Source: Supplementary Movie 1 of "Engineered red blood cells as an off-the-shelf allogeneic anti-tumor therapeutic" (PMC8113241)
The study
The authors turn red blood cells into artificial antigen-presenting cells carrying a peptide on MHC class I, the costimulatory ligand 4-1BBL and the cytokine IL-12, and test them on T cells in culture and in mice.

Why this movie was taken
It is the control of a pair of in vitro live confocal movies. Unmodified mouse red blood cells (mRBC-CTRL), stained with CellTrace Far Red (red), are immobilized on coverglass coated with anti-TER-119 antibody. Mouse OT-1 CD8+ T cells, whose receptor recognizes an ovalbumin peptide on H-2Kb, were activated for 2 days with anti-CD3/CD28 beads and labelled with an AF488-conjugated anti-TCRβ Fab (green), then added on top. The companion movie uses red cells carrying OVA peptide-MHC, 4-1BBL and IL-12. Single view, ×100 objective, 37 °C. Per the methods, imaging began about 10 min after adding T cells, one image every 10 s for 15 min. No clock or scale bar is visible.

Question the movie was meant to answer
How do activated OT-1 T cells behave over time on a layer of unmodified red blood cells?

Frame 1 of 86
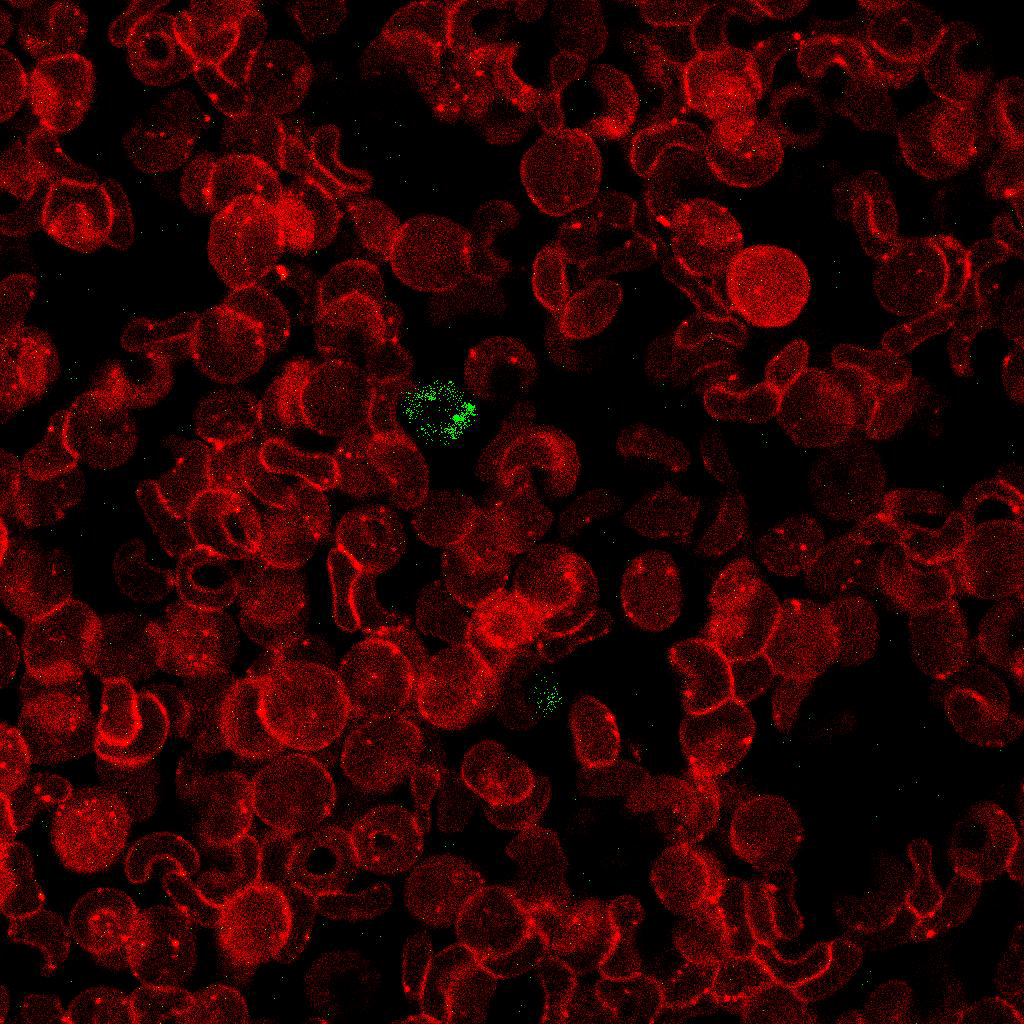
Two OT-1 CD8+ T cells rest among unmodified red blood cells that should give their receptor nothing to recognize. The OT-1 receptor binds an ovalbumin peptide held by H-2Kb. When a T cell meets that ligand, its receptors form signalling microclusters that move inward at the contact, and the cell usually stops crawling and spreads into a synapse. These control red cells carry no added peptide-MHC, 4-1BBL or IL-12, so the experiment asks what already-activated T cells do with physical contact alone.

The red cells are tethered through TER-119 in a crowded, overlapping layer with gaps. CellTrace Far Red, which binds protein amines, outlines discs, folded cups and cells seen edge-on, and most look intact. One bright, round, evenly filled cell is probably a spherocyte.

The upper T cell sits in a gap touching or nearly touching red cells. Its TCRβ is punctate around a dim centre, as expected for a surface receptor, with brighter clusters on one side. That asymmetry need not mean antigen signalling: it could reflect a polarized crawling cell, earlier bead stimulation or internalized receptor. The lower T cell shows only a small, faint patch, probably because the optical section grazes its edge. Motility cannot be judged from one frame.

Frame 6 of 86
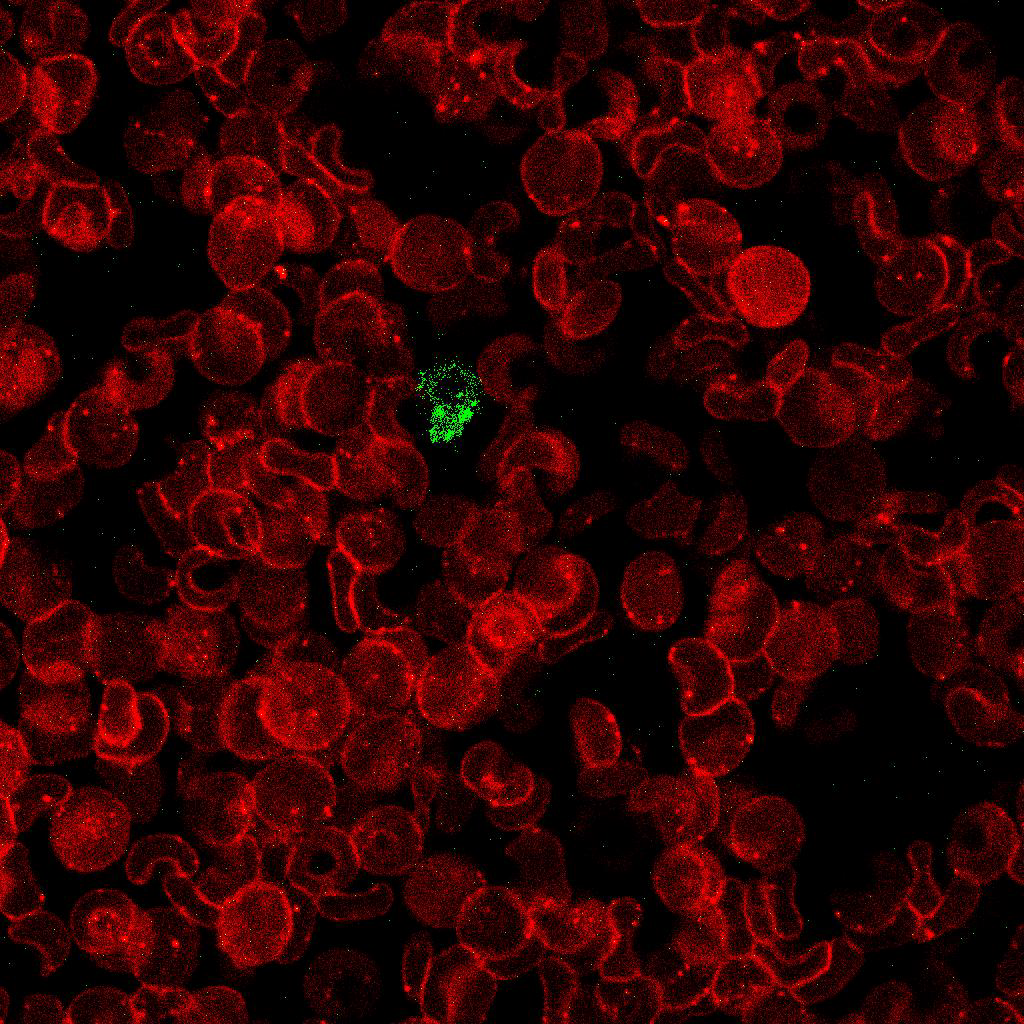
The upper T cell is actively reshaping rather than spreading into a stable contact. Over about 50 s it stays in the same gap, with net movement well under a cell diameter. Its TCRβ goes from one-sided clusters to a fainter, more even speckle, briefly a compact patch, then a ring, and finally a ring-shaped body with a dense lobe. The shifting pattern argues against the first asymmetry having been a fixed receptor cap.

The lobe may be an emerging uropod, the rear projection of a polarized T cell, where folded membrane and recycling receptor could concentrate TCRβ. It points into open space rather than against a visible red cell, so contact-driven clustering is not the obvious cause, although a red cell above or below the section could be hidden. Some of the variation may be the cell rocking through the thin optical section.

The lower T cell leaves the section within 10 s, probably because it was loosely attached or moving, while the tethered red cells largely hold their places.

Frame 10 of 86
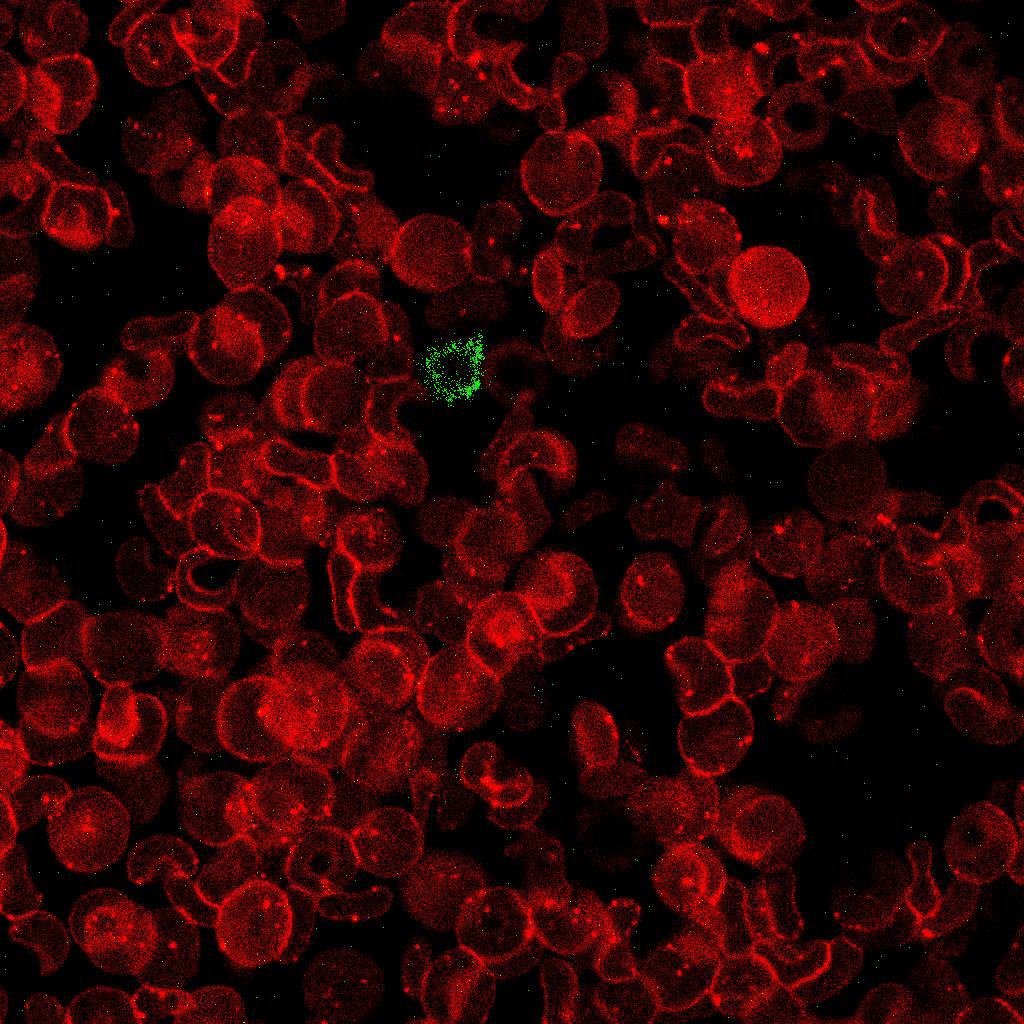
The T cell keeps remodelling without settling into a synapse. Its dense TCRβ lobe is gone from the section within 10 s, leaving a ring that becomes rounder and more even by 30 s, apart from a few puncta trailing off one side at 20 s. Ten seconds later the cell is smaller and angular, with a point on another side. This turnover weakens my uropod reading: a persistently polarized crawler would tend to keep its rear, whereas this looks more like transient protrusions, probably actomyosin-driven. Tilting through the section could produce part of it, and in the last 10 s red-cell outlines across the field also change together, so a small focal shift probably contributes to the smaller, angular profile.

The even ring shows receptor spread around the membrane, so the lobe's enrichment did not persist as a cap in this plane. The new point and brighter edge face a faint neighbouring red cell, but a single frame cannot establish receptor engagement. The cell has shifted about a third of its diameter, away from the former lobe, so it is probing locally more than migrating.

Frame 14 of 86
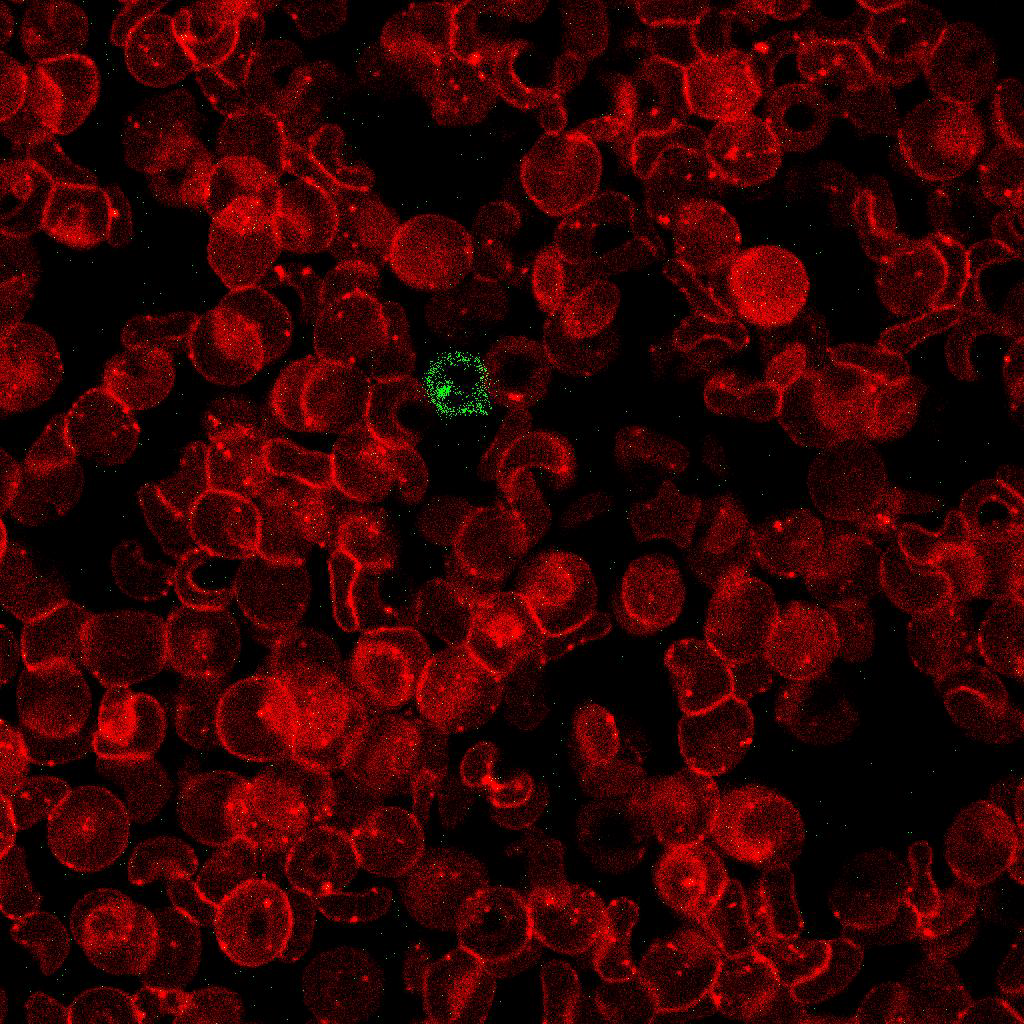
The T cell holds its new protrusion for about 20 s and then loses it, as expected of a cell probing its surroundings without capturing a ligand. The TCRβ-rich point persists beside the faint red cell through two more images, while the body changes from a ring to filled speckle, then gives way within 10 s to a nearly smooth ring. Had that receptor patch been anchored by recognition, it would more likely have stayed or drawn the membrane into a broad contact; retraction favours a transient actin-driven extension.

TCRβ next brightens along the opposite side, and by the end a compact cluster lies just inside the rim there, while a small new corner forms elsewhere. The cluster could be receptor in recycling endosomes, if labelled Fab was internalized, or folded surface membrane. Many red cells also change their cut outlines slightly, so some focal drift contributes. The T cell has moved only about a quarter of its diameter and still forms no lasting synapse.

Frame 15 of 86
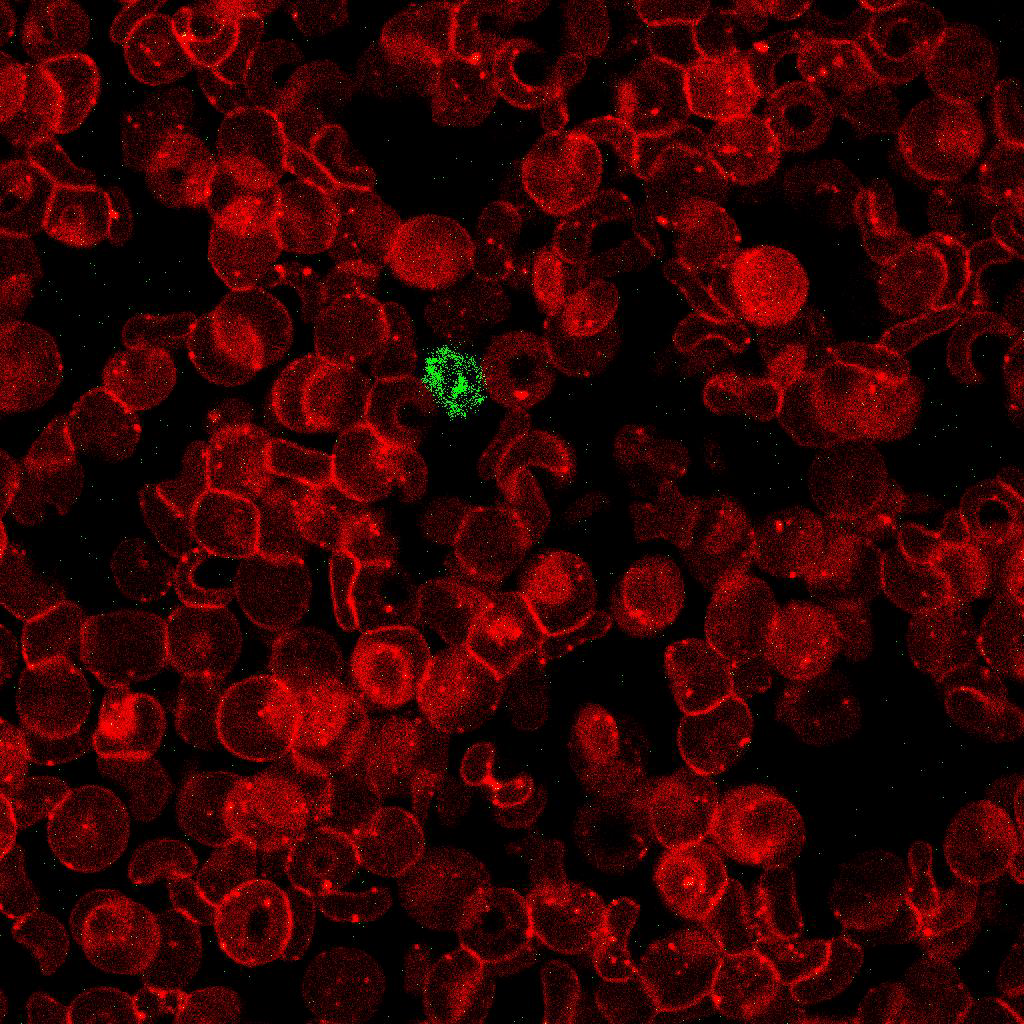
Within 10 s the T cell shows a different receptor pattern without moving its centre appreciably. The hollow TCRβ ring and its small corner give way to a slightly elongated body filled with bright speckle, densest in a patch in the middle and along the side away from the neighbouring red cell. Labelled receptor could have been gathered into membrane folds or endosomes, but a ring could also become speckle simply because the section now grazes the cell's upper or lower surface. Neighbouring red cells sharpen or change outline in the same interval, so a focal shift probably explains part of the change, including the extra brightness.

The adjoining red cell is now clearer and appears to touch or nearly touch the T cell, yet TCRβ is not concentrated along that border. This argues against receptor engagement there, though a contact above or below the plane remains possible. One frame cannot distinguish the central patch from a synaptic cluster seen face-on; persistence would be needed.

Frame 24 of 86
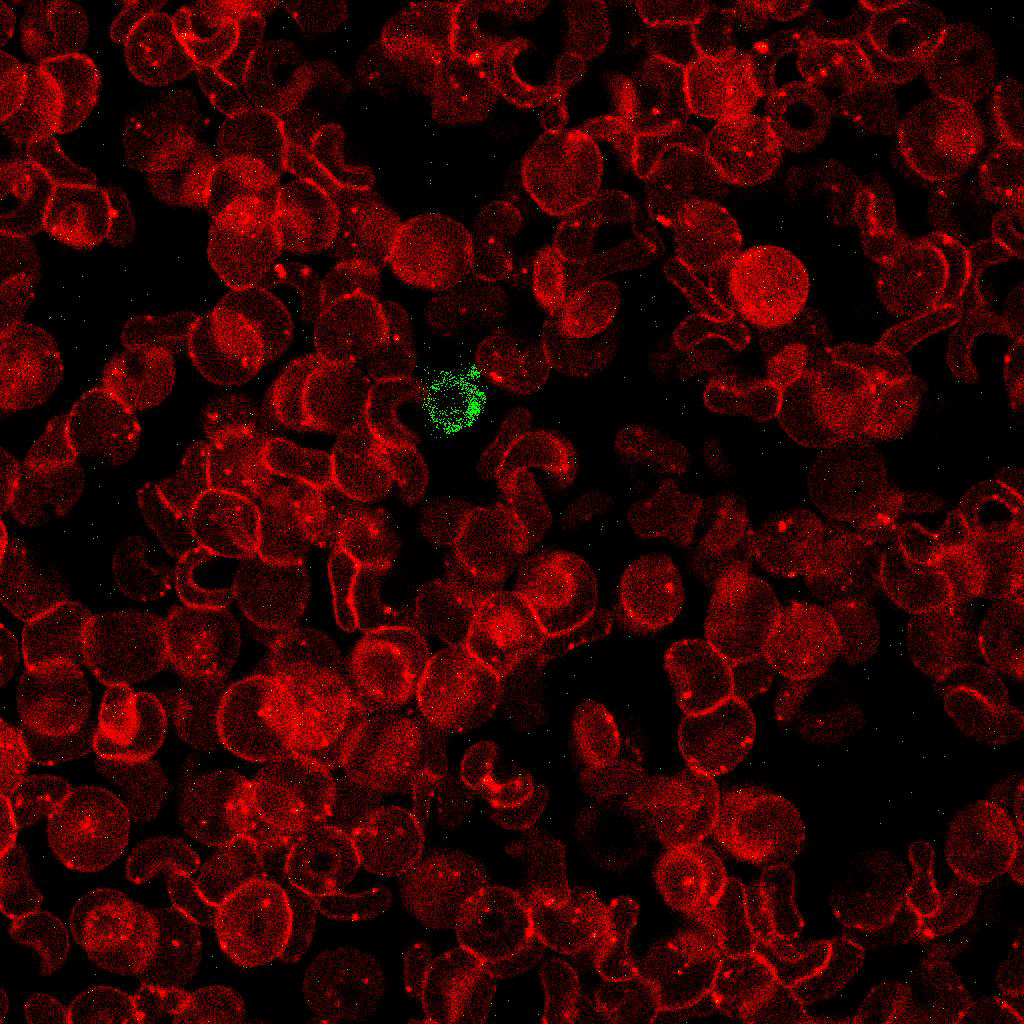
The T cell keeps sampling its surroundings and forms no lasting contact. The central TCRβ patch I could not rule out as a face-on synaptic cluster disperses within 20 s, which argues against a stable synapse there. By 30 s only a narrow, broken patch of the cell remains, yet 10 s later it is round again. Neighbouring red cells change far less over those 20 s, so the T cell itself is probably bobbing or reshaping through the section, as a loosely held cell would.

TCRβ then gathers on the side facing the adjoining red cell at about 40 and 60 s, fades to weak speckle by 80 s, and returns as a ring with a small nub touching or nearly touching that cell. From about 50 s red-cell outlines across the field also change together, so a focal drift probably helps turn the speckle into a ring. The recurrence could reflect repeated membrane probing or weak adhesion, but the gap in between argues against anchored receptor. The T cell neither flattens against the red cell nor visibly drags it, and its net shift remains about a quarter of its diameter.

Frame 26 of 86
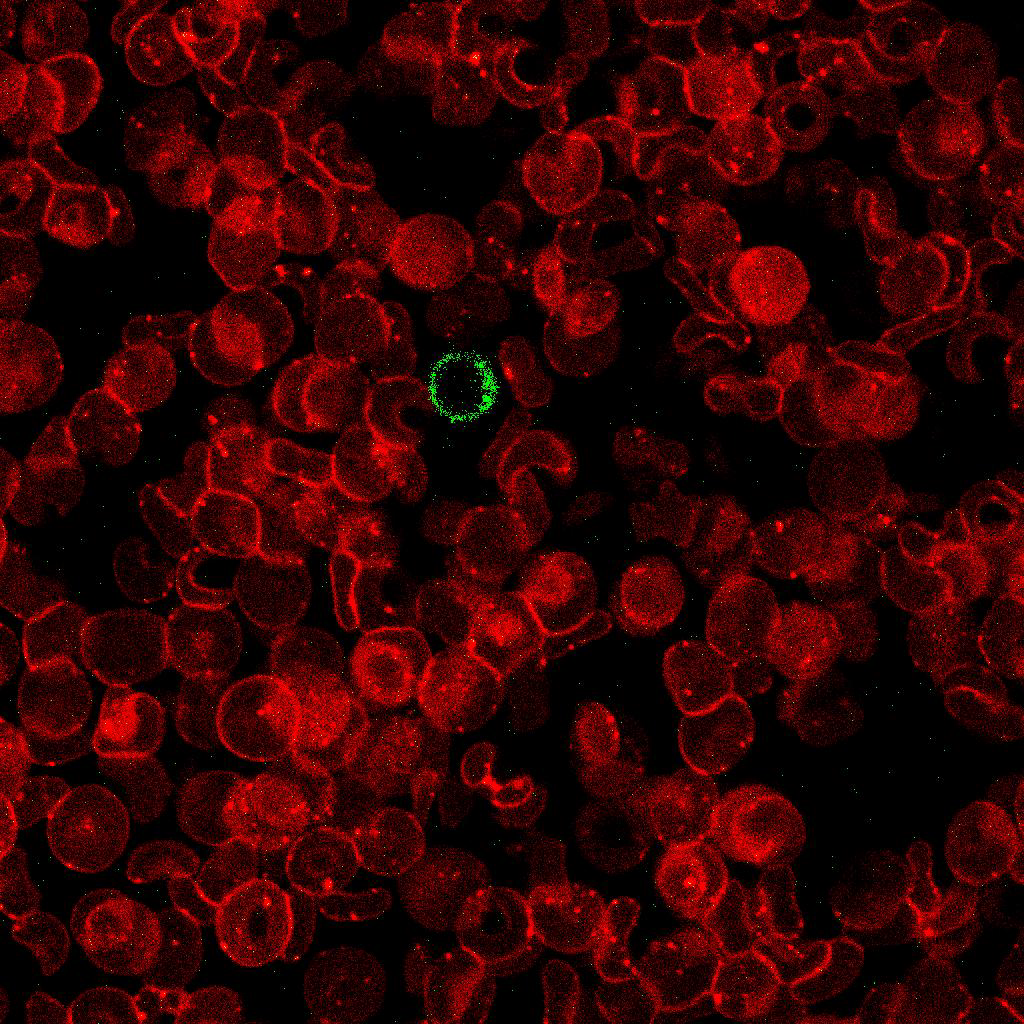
The T cell withdraws its nub and rounds up, so this contact too fails to mature into a synapse. Within 10 s the nub disappears and TCRβ is brighter along the side facing the adjoining red cell, while a few puncta trail from the opposite side. By 20 s those are gone and the cell is a nearly circular, hollow ring with receptor around its whole rim. Denser clusters persist on the red-cell side, but the membrane there stays convex, with a narrow gap and no flattening. The clusters could be membrane folds or receptor near the surface, and they are too brief to imply engagement.

The cell has shifted about a fifth of its diameter toward that red cell, which meanwhile changes from a broad disc to a narrow, tilted profile. The T cell may have nudged a loosely tethered neighbour, but the red cell could have rocked by itself. Elsewhere, red-cell outlines return to those seen 40–50 s earlier, when the same plane cut the T cell as filled speckle. Focus therefore does not explain the larger, cleaner ring: the T cell itself has probably risen, sunk or rounded out, so that its equator now lies in the section.

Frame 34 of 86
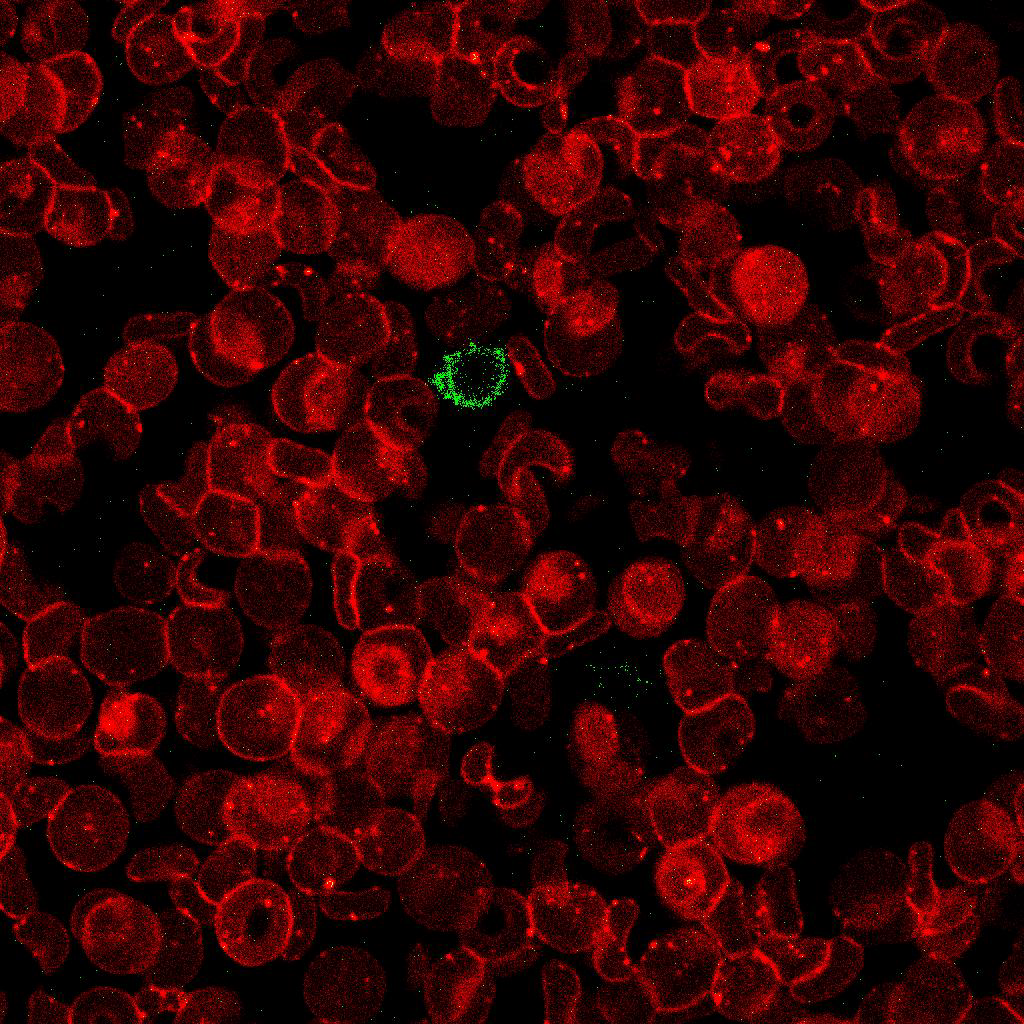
The T cell extends and withdraws TCRβ-rich protrusions in several directions, sampling neighbours without committing to one. Within 10 s a nub touches or nearly touches a bright spot on the adjoining red cell's edge, but by 30 s it is gone and by 40 s the cell is an almost smooth ring. A point then forms away from that neighbour at 50 s, small tips appear at opposite ends at 70 s, and a broader lobe faces a red cell on the other side at 80 s. Because the hollow ring persists while these extensions change place, real membrane remodelling, probably actin-driven, explains them better than focal drift alone.

The adjoining red cell keeps rocking even after the nub retracts, so its movement need not mean pulling. The T cell shifts only about a fifth of its diameter. The new lobe's persistence is untested.

Faint TCRβ speckle also appears in a distant gap at the end, probably the edge of another T cell entering the section, possibly the one that left earlier.

